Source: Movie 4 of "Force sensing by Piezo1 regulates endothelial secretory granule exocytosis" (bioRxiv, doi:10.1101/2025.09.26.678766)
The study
The authors ask whether the force-gated channel Piezo1 influences release of Weibel-Palade bodies (WPBs), the endothelial storage granules that contain von Willebrand factor (VWF), using cultured human endothelial cells and confocal intravital microscopy of mouse cremaster muscle venules.

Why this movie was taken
It is part of the introduction of the EGFP-Rab27a transgenic mouse as a way to image WPBs in living tissue. It shows a post-capillary venule of an anaesthetised mouse after topical histamine (30 µM); Yoda1, the Piezo1 agonist, is not mentioned for this movie. Green: EGFP-Rab27a, marking WPBs in endothelial cells and also neutrophils (the large green cell is labelled "Neutrophil"). Blue: anti-PECAM-1-AF647, endothelial junctions. Red: injected anti-VWF-AF555, labelling secreted VWF. Single panel with printed labels and pointers. Methods give 1 µm z-steps; how the stacks were displayed is not stated. The clock runs from 0 to 1467 s over 72 frames, about 21 s apart if even. Scale bar length is not given.

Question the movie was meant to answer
How do WPBs, VWF signal and neutrophils behave over time in a histamine-exposed venule in a living mouse?

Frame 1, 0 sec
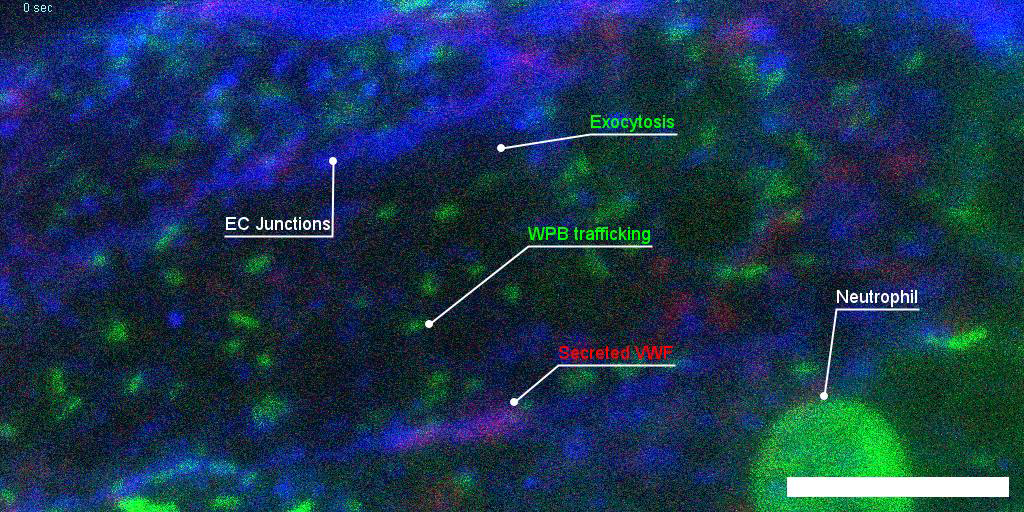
The wall of this post-capillary venule is a sheet of thin endothelial cells that keep VWF ready for rapid release. VWF multimers are packed as tubules inside WPBs, giving many of these granules a rod shape, and Rab27a joins WPBs as they mature, linking them to actin and to the secretory machinery. In endothelium generally, histamine acts through H1 receptors to raise calcium, and WPBs then fuse with the plasma membrane, releasing VWF that captures platelets and exposing P-selectin that slows leukocytes. In cultured endothelium a fusing WPB collapses from a rod to a sphere within a fraction of a second, and EGFP-Rab27a can still mark the fused remnant (PMC4169479), so a rod that rounds up and then disappears would fit exocytosis. The injected antibody should mainly reach VWF already outside the cell.

At clock zero the endothelium still holds many WPBs: short rods and rounder spots, some perhaps rods seen end-on, lie scattered through the cell bodies between PECAM-1-marked junctions. Anti-VWF signal is already present, most clearly along the lower junction, so some VWF has probably been secreted before this frame, although how long histamine has acted is not stated. A neutrophil, strongly EGFP-Rab27a-positive and rounded, sits beside that border; whether it is in the lumen, adherent or outside the vessel cannot be told. The labelled trafficking and exocytosis sites mark events that only later frames can show.

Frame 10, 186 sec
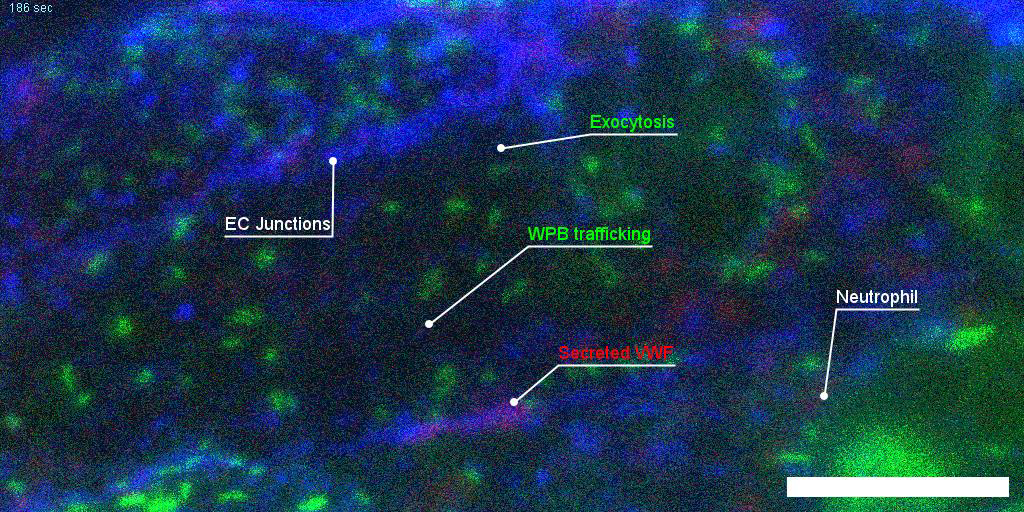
One WPB makes a long, directed run through the endothelial cell while most others stay put. It starts at the trafficking label and moves steadily toward the upper junction from about 20 s, passing one stationary WPB by 62 s and another by about 100 s. By 186 s it has travelled about 0.7 of a neutrophil diameter relative to WPBs that hardly move. In cultured endothelium such long-range runs need microtubules, while actin tethering through Rab27a and MyRIP restricts WPB movement (PMC4760305), so this granule was probably riding a microtubule and its neighbours held by actin; neither filament is labelled.

A rod beside the exocytosis label stays in place, so nothing has fused there yet, and VWF along the lower junction persists without growth. I see no mass degranulation.

The neutrophil at the lower border changes too. Up to 82 s it stays beside the border, its EGFP-Rab27a excluded from dark patches that are probably lobes of its segmented nucleus. By 124 s it has drawn back, and by 186 s only a smaller, softer-edged part remains visible. It could be crawling or moving out of the imaged depth; the frames do not show it crossing the endothelium. Its retreat reveals a short EGFP-Rab27a rod, probably an endothelial WPB.

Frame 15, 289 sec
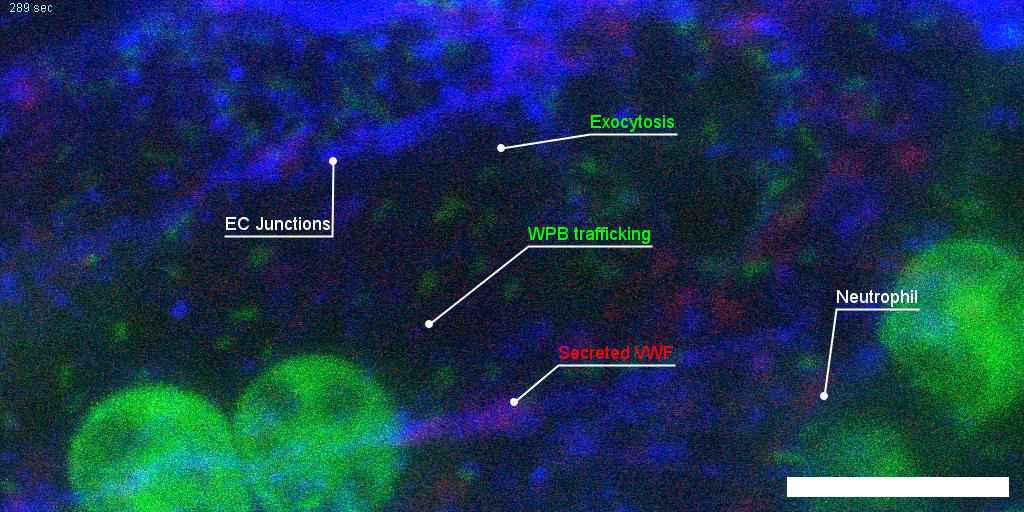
Neutrophils now arrive along the venule wall and begin to slow down, as expected when rolling gives way to firmer adhesion. An elongated cell appears by the VWF-marked junction at 206 s, and by 227 s two neutrophils are strung along this border. If these are the same cells from frame to frame, both travel in one direction, more than a cell diameter per frame at first but only a small fraction of one by 289 s, when they sit rounded and side by side. Another spans the endothelial cell at 268 s and is gone by 289 s, so it is probably moving faster, and its length may be partly motion during scanning.

In venules generally, P-selectin exposed by WPB fusion supports rolling, and activated integrins then arrest the cell; neither is labelled here. The pair passes the VWF patch before slowing, so VWF itself is not clearly the anchor. Individual WPBs keep their places; their shared dimming as the bright neutrophils arrive looks like display scaling, not exocytosis.

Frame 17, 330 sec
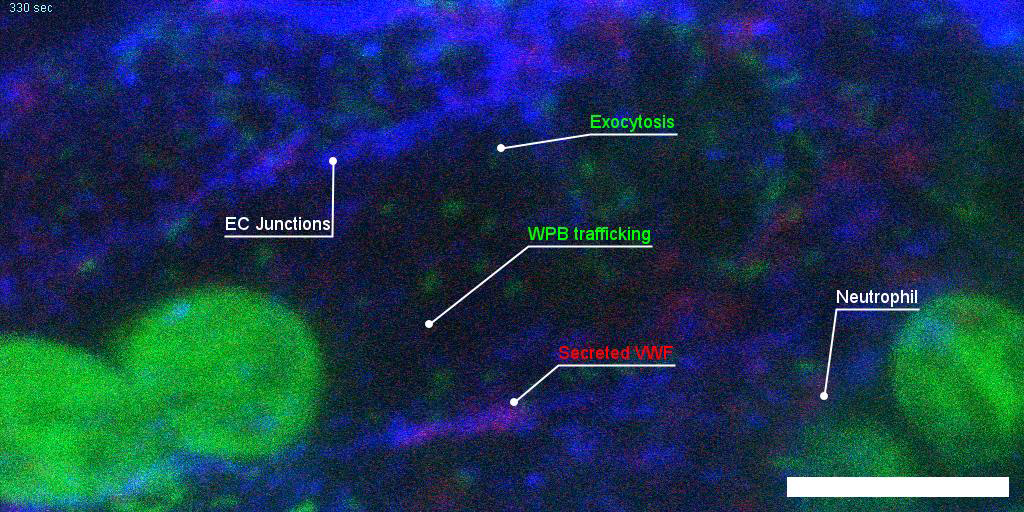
The neutrophils by the lower junction are still rolling, so my earlier reading of a shift toward firm adhesion was premature. From 289 to 310 s the pair creeps by a small fraction of a cell diameter, but by 330 s, if these are the same two cells, they have moved about half a diameter further the same way and look streaked, as though moving during the scan. Such stop-and-go motion fits bonds to selectins forming and breaking under flow, though no adhesion molecule is labelled.

At 310 s a row of faint, overlapping neutrophil profiles crosses the endothelial cell, and it is gone by 330 s. This is probably one or a few fast cells caught repeatedly as the z-stack was acquired. By contrast, the neutrophil on the downstream-opposite side only shifts slowly, closer to crawling or firm attachment.

The VWF patch stays on the junction after the pair leaves, and the uncovered WPBs largely persist, with no clear exocytosis.

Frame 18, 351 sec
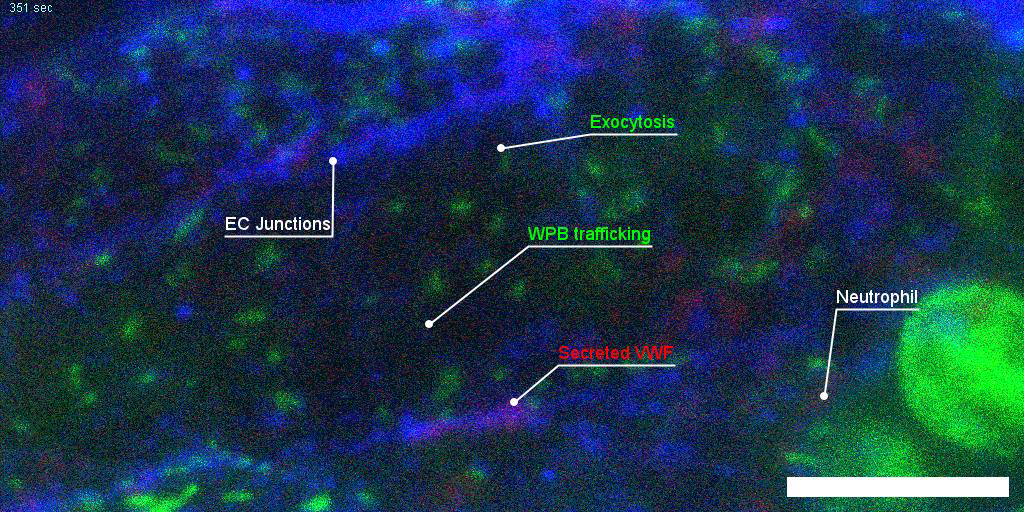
The two neutrophils by the lower junction have let go of this stretch of endothelium, which fits rolling or detachment better than stable arrest. They had moved about half a diameter in the previous interval. Now both are gone, so if they kept the same direction, the trailing cell covered at least about one and a half diameters in 21 s. They could also have detached into the flow or left the imaged depth.

The endothelium they covered still holds scattered WPB rods and spots, with brighter ones clustered along the lower border, and no new VWF patch marks where they sat. Their passage therefore did not empty these cells, though single fusions beneath them could have been missed. WPBs across the field look brighter together, more likely display scaling than Rab27a recruitment.

The neutrophil on the opposite side stays nearly in place, consistent with firm attachment or slow crawling. The junctional VWF patch persists, with no clear exocytosis.

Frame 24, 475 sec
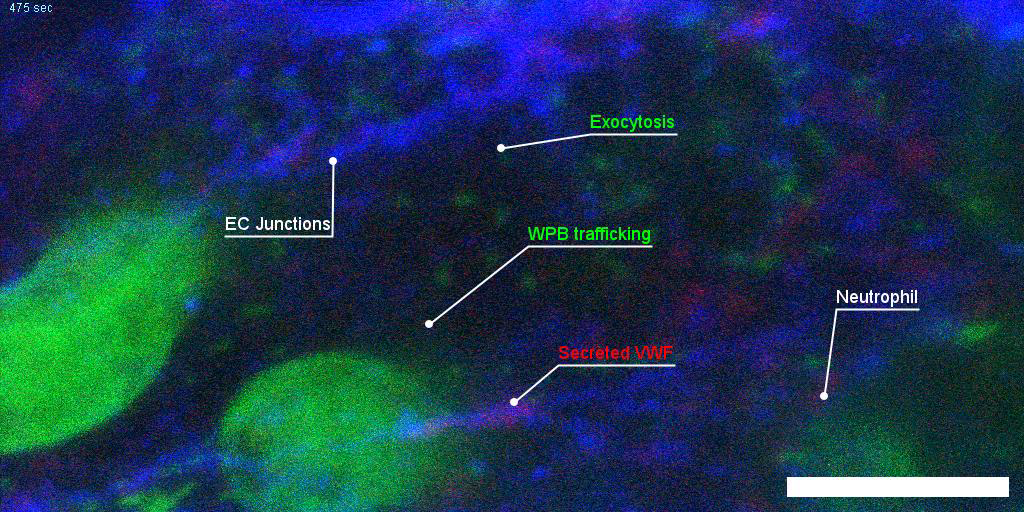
The neutrophil I read as firmly attached or crawling slowly was only paused: it lets go and rolls along the lower junction the way the earlier pair went. It creeps until 392 s and shifts by about a third of a diameter by 413 s. If this is the same cell, it covers roughly one and a half diameters by 434 s, looking streaked, then slows to less than one per frame. This fits adhesive bonds breaking and re-forming under flow.

It rolls across the VWF patch, sitting over it at 454 s, without stopping there or visibly removing it, so VWF again does not act as a clear anchor. A second neutrophil, seen as overlapping profiles near the upper junction at 454 s, is probably the cell leaving the venule segment at 475 s.

The rolling cell uncovers a bright WPB rod that stays in place. Other WPBs dim together with bright neutrophils present, again probably display scaling; no fusion is clear.

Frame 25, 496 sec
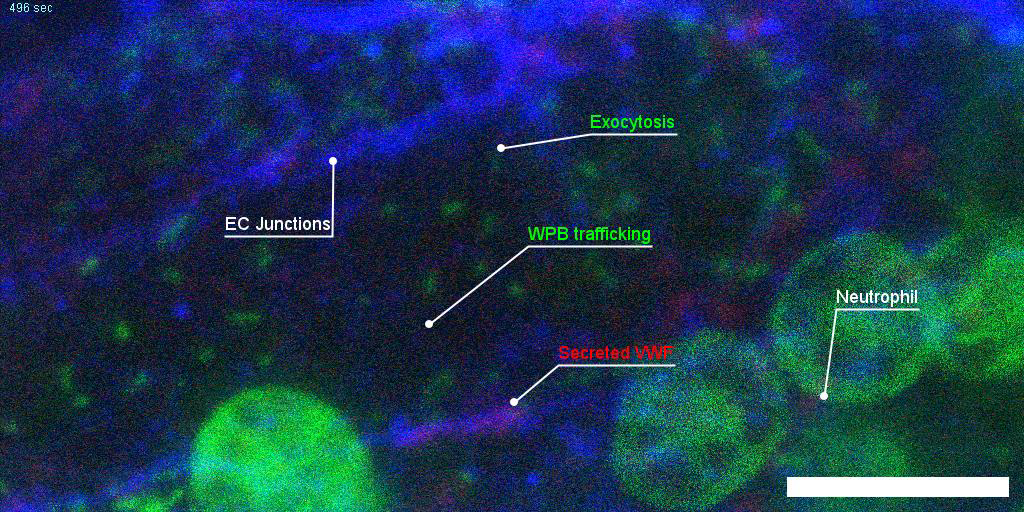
Neutrophil traffic along this venule wall continues, with one cell nearly stalled while others leave and arrive. The neutrophil on the lower junction slows further, shifting only about a quarter of its diameter in the same direction, so its bonds to the wall probably now last longer; earlier restarts warn against calling this arrest. The larger cell near the upper junction has gone, as its position at 475 s suggested.

On the opposite, apparently upstream side, several dim round profiles appear, with dark areas that are probably nuclear lobes. They could be several neutrophils, or one or two rolling cells caught at successive positions during the z-stack.

The endothelium uncovered by the departing neutrophil still holds roughly ten WPB rods and spots, with no new VWF patch among them, so its passage did not trigger wholesale release there. The junctional VWF patch is clearer now that the slow neutrophil has moved off its end, which is not evidence of growth, and no fusion is clear.

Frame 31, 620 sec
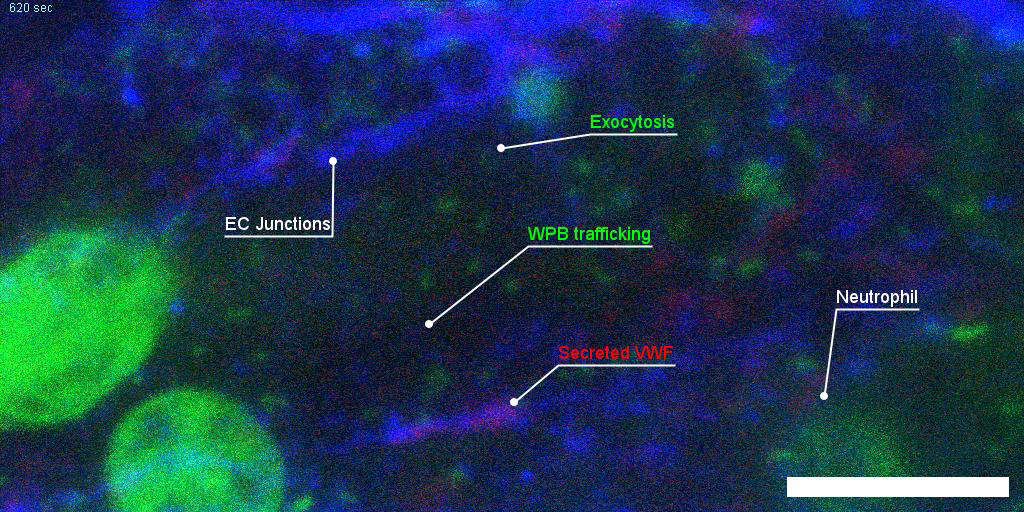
Two modes of neutrophil movement now run side by side on this endothelium. The neutrophil at the lower junction creeps only about half a diameter in 124 s, with most of that between 516 and 558 s. This suits slow rolling or crawling on longer-lived, probably integrin-assisted, bonds. Other neutrophils cross the same stretch within a frame or two: the dim upstream profiles have gone by 516 s, when two elongated profiles span the endothelium, and these have cleared by 558 s. Another neutrophil lies near the upper junction at 599 s and may be the cell beside the slow one at 620 s.

The endothelium crossed at 516 s shows the same arrangement of WPBs at 558 s, so that contact did not trigger wholesale release. Shared dimming at 620 s again tracks a bright neutrophil. The VWF patch persists, with no clear fusion.

From 578 s a small, round EGFP-Rab27a-positive body shifts along the upper junction. Its size suggests a platelet, though a cell fragment is possible.

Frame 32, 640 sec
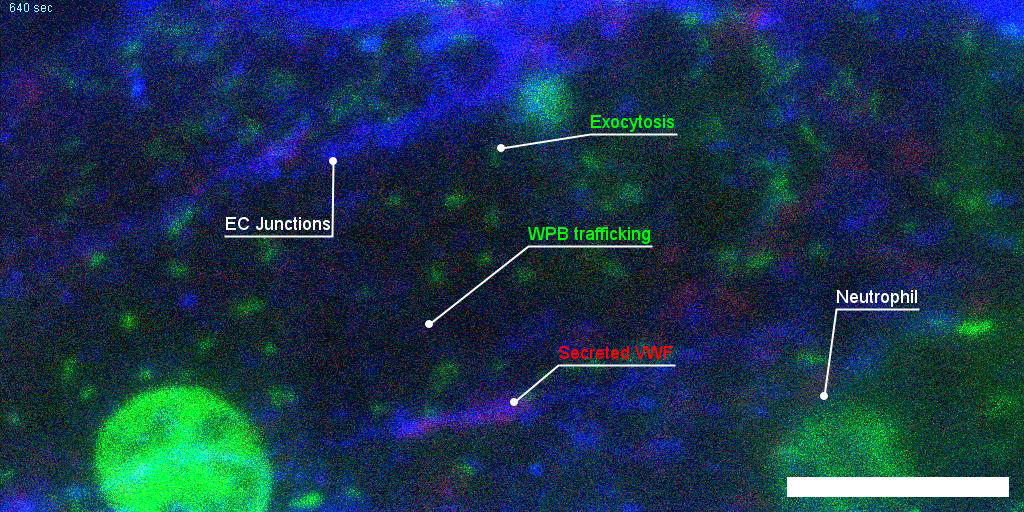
One neutrophil leaves this stretch of endothelium while its neighbour holds on, so cells on the same wall differ in how firmly they are bound. The larger cell has moved out of view within 20 s, by rolling on or detaching. The slow cell shifts by less than a tenth of its diameter, which fits crawling or temporary arrest on longer-lived, probably integrin-assisted, bonds. A PECAM-1-positive band across it roughly continues the lower junction, so it may be sitting over an endothelial border, though neutrophils carry PECAM-1 too. Nothing here shows it crossing the wall.

The endothelium uncovered by the departing cell holds about eight WPB rods and spots and no new VWF patch, again arguing against wholesale release on contact. WPBs across the whole field reappear together, most likely display scaling rather than new granules, and no fusion is clear.

The small body at the upper junction barely moves and carries both EGFP-Rab27a and PECAM-1 signal; this is compatible with an adherent platelet, but the junction beneath could contribute.

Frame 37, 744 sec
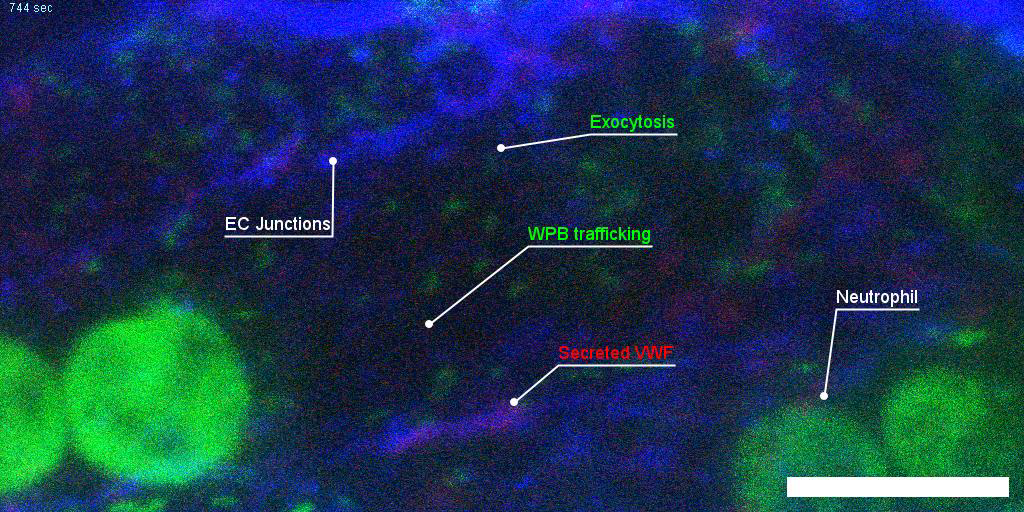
A neutrophil rolling fast along the wall catches the slow one, and the two then leave together, so the slow cell's bonds were reversible. The newcomer crosses the VWF patch at 682 s and touches its neighbour by 702 s. The slow cell, almost stationary until then, moves about a third of a diameter by 723 s and further by 744 s. The collision may have dislodged it, though its bonds could have failed independently. Upstream, the dim neutrophil at the label regains a clear outline near its earlier place, so it probably stayed there at the edge of the imaged depth rather than leaving. A second cell appears beside it by 744 s.

The PECAM-1 band stays roughly aligned with the lower junction as cells pass, favouring an endothelial border rather than neutrophil PECAM-1. The small, probable platelet was not firmly held, as I had suggested: it moves along the upper junction in the neutrophils' direction, slows, then disappears by 702 s.

The VWF patch outlasts the crossing. Many endothelial WPBs keep their places but dim together, again probably display scaling, so no single fusion can be called.

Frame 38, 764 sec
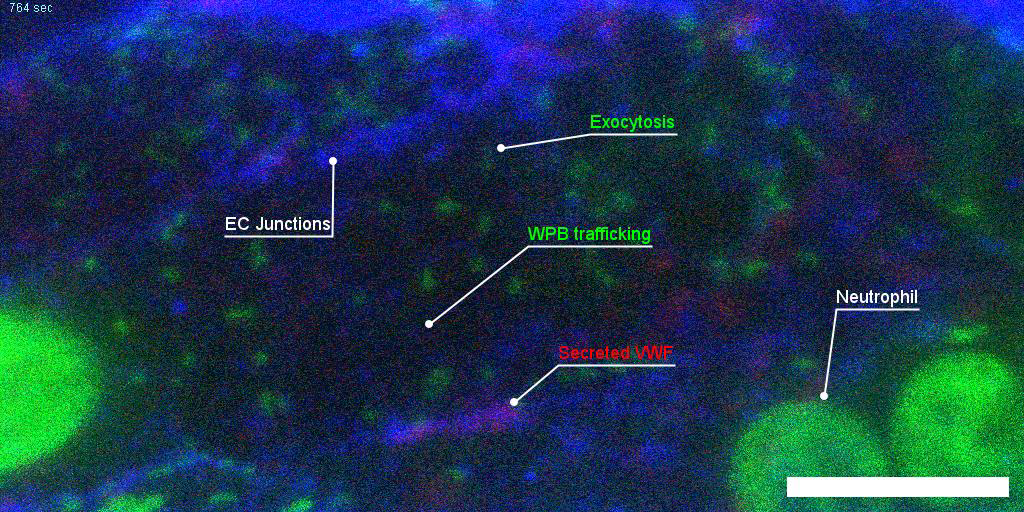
The two neutrophils that met on this stretch of endothelium continue to roll off downstream. The leading one is now out of view, and the trailing one has moved by most of a diameter in 20 s. It was probably held only by short-lived bonds, since it sped up rather than spreading and arresting. Upstream, the other two neutrophils barely shift, so fast and slow cells still share this wall. One shows a curved EGFP-Rab27a-poor zone, probably its nucleus, which is often ring-shaped in mouse neutrophils.

The departing cell uncovers several scattered WPB spots and a short rod, with larger rods near the lower border and no new VWF patch, again arguing against wholesale release beneath it. A PECAM-1 arc remains where the cell sat, strengthening the reading of an endothelial border rather than neutrophil PECAM-1.

WPBs brighten across the field together, again probably display scaling. The VWF patch persists unchanged, and no fusion is clear.

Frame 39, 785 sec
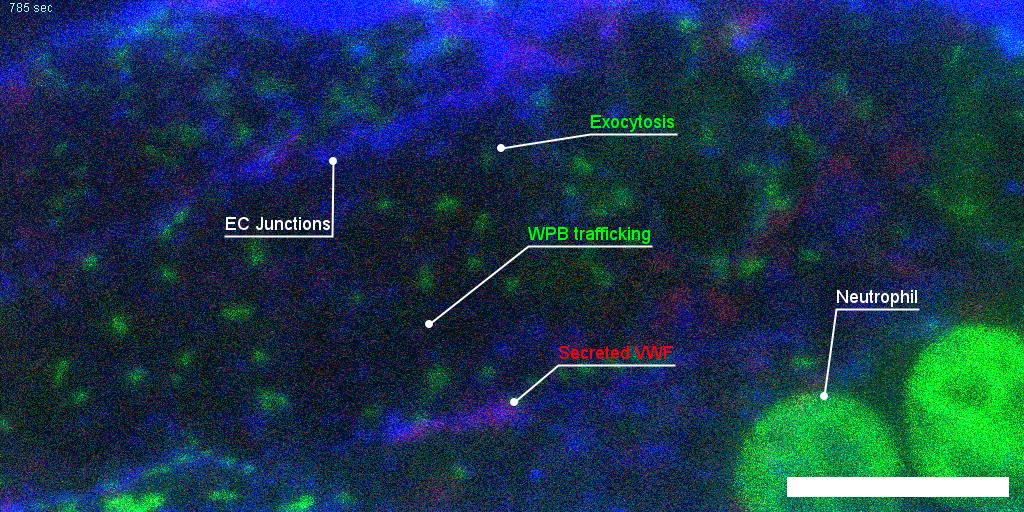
The last of the rolling neutrophils has let go of the downstream endothelium or rolled out of view, while the two upstream cells stay attached. The endothelium it covered still holds a WPB rod and a few spots, and no new VWF patch marks the contact. WPBs that were already visible beside it keep their positions, so those granules were neither released nor rearranged as the cell left.

With the surrounding WPBs as fixed references, the two upstream neutrophils shift by only about a tenth to a fifth of a diameter, slightly against the direction the rollers took. Flow alone would not readily push them that way, so they are probably crawling or changing shape. In other venules, intraluminal crawling depends largely on the integrin Mac-1, which is not labelled here. One has a rounded EGFP-Rab27a-poor centre, which could be the hole of a ring-shaped nucleus or a gap between lobes.

The junctional VWF patch is unchanged, and no fusion is clear.

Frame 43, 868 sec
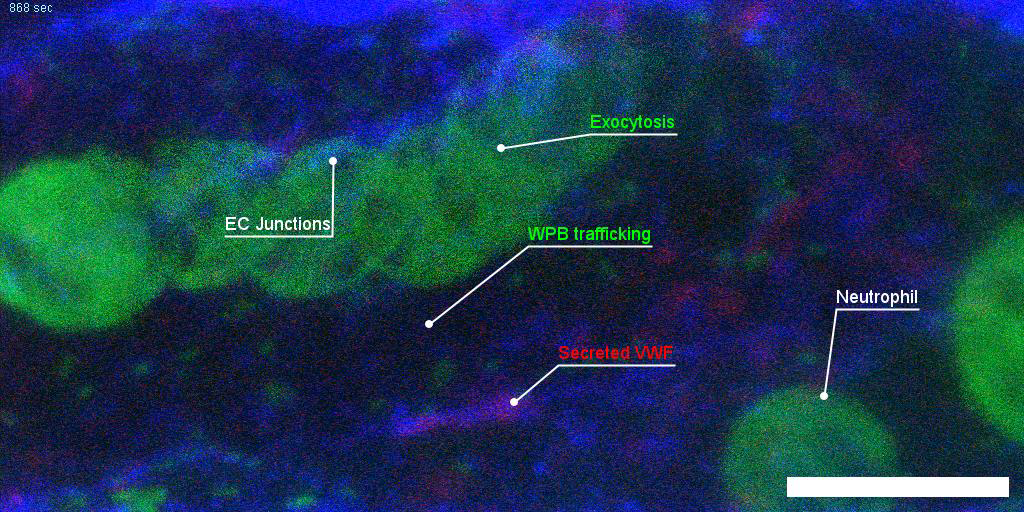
Neutrophils use this endothelium in two ways at once: slow crawling by attached cells and fast rolling by newcomers. From 785 to 868 s the larger upstream neutrophil first shifts about a third of a diameter against the rolling direction, then moves sideways across the wall, well over half a diameter in all. This strengthens the reading of active crawling, since flow would not carry it that way. Its neighbour barely moves, so the two separate.

At 868 s a chain of overlapping neutrophil profiles suddenly lies along the upper junction. No cell was there at 847 s, so this is probably one or a few fast rollers caught repeatedly during the z-stack. The brighter, rounder downstream profile could be a cell slowing or a separate neutrophil.

WPBs in the central cell keep their arrangement until 847 s. At 868 s they dim together with the attached neutrophils, which supports display scaling rather than release. The exocytosis site is now covered, and the VWF patch persists.

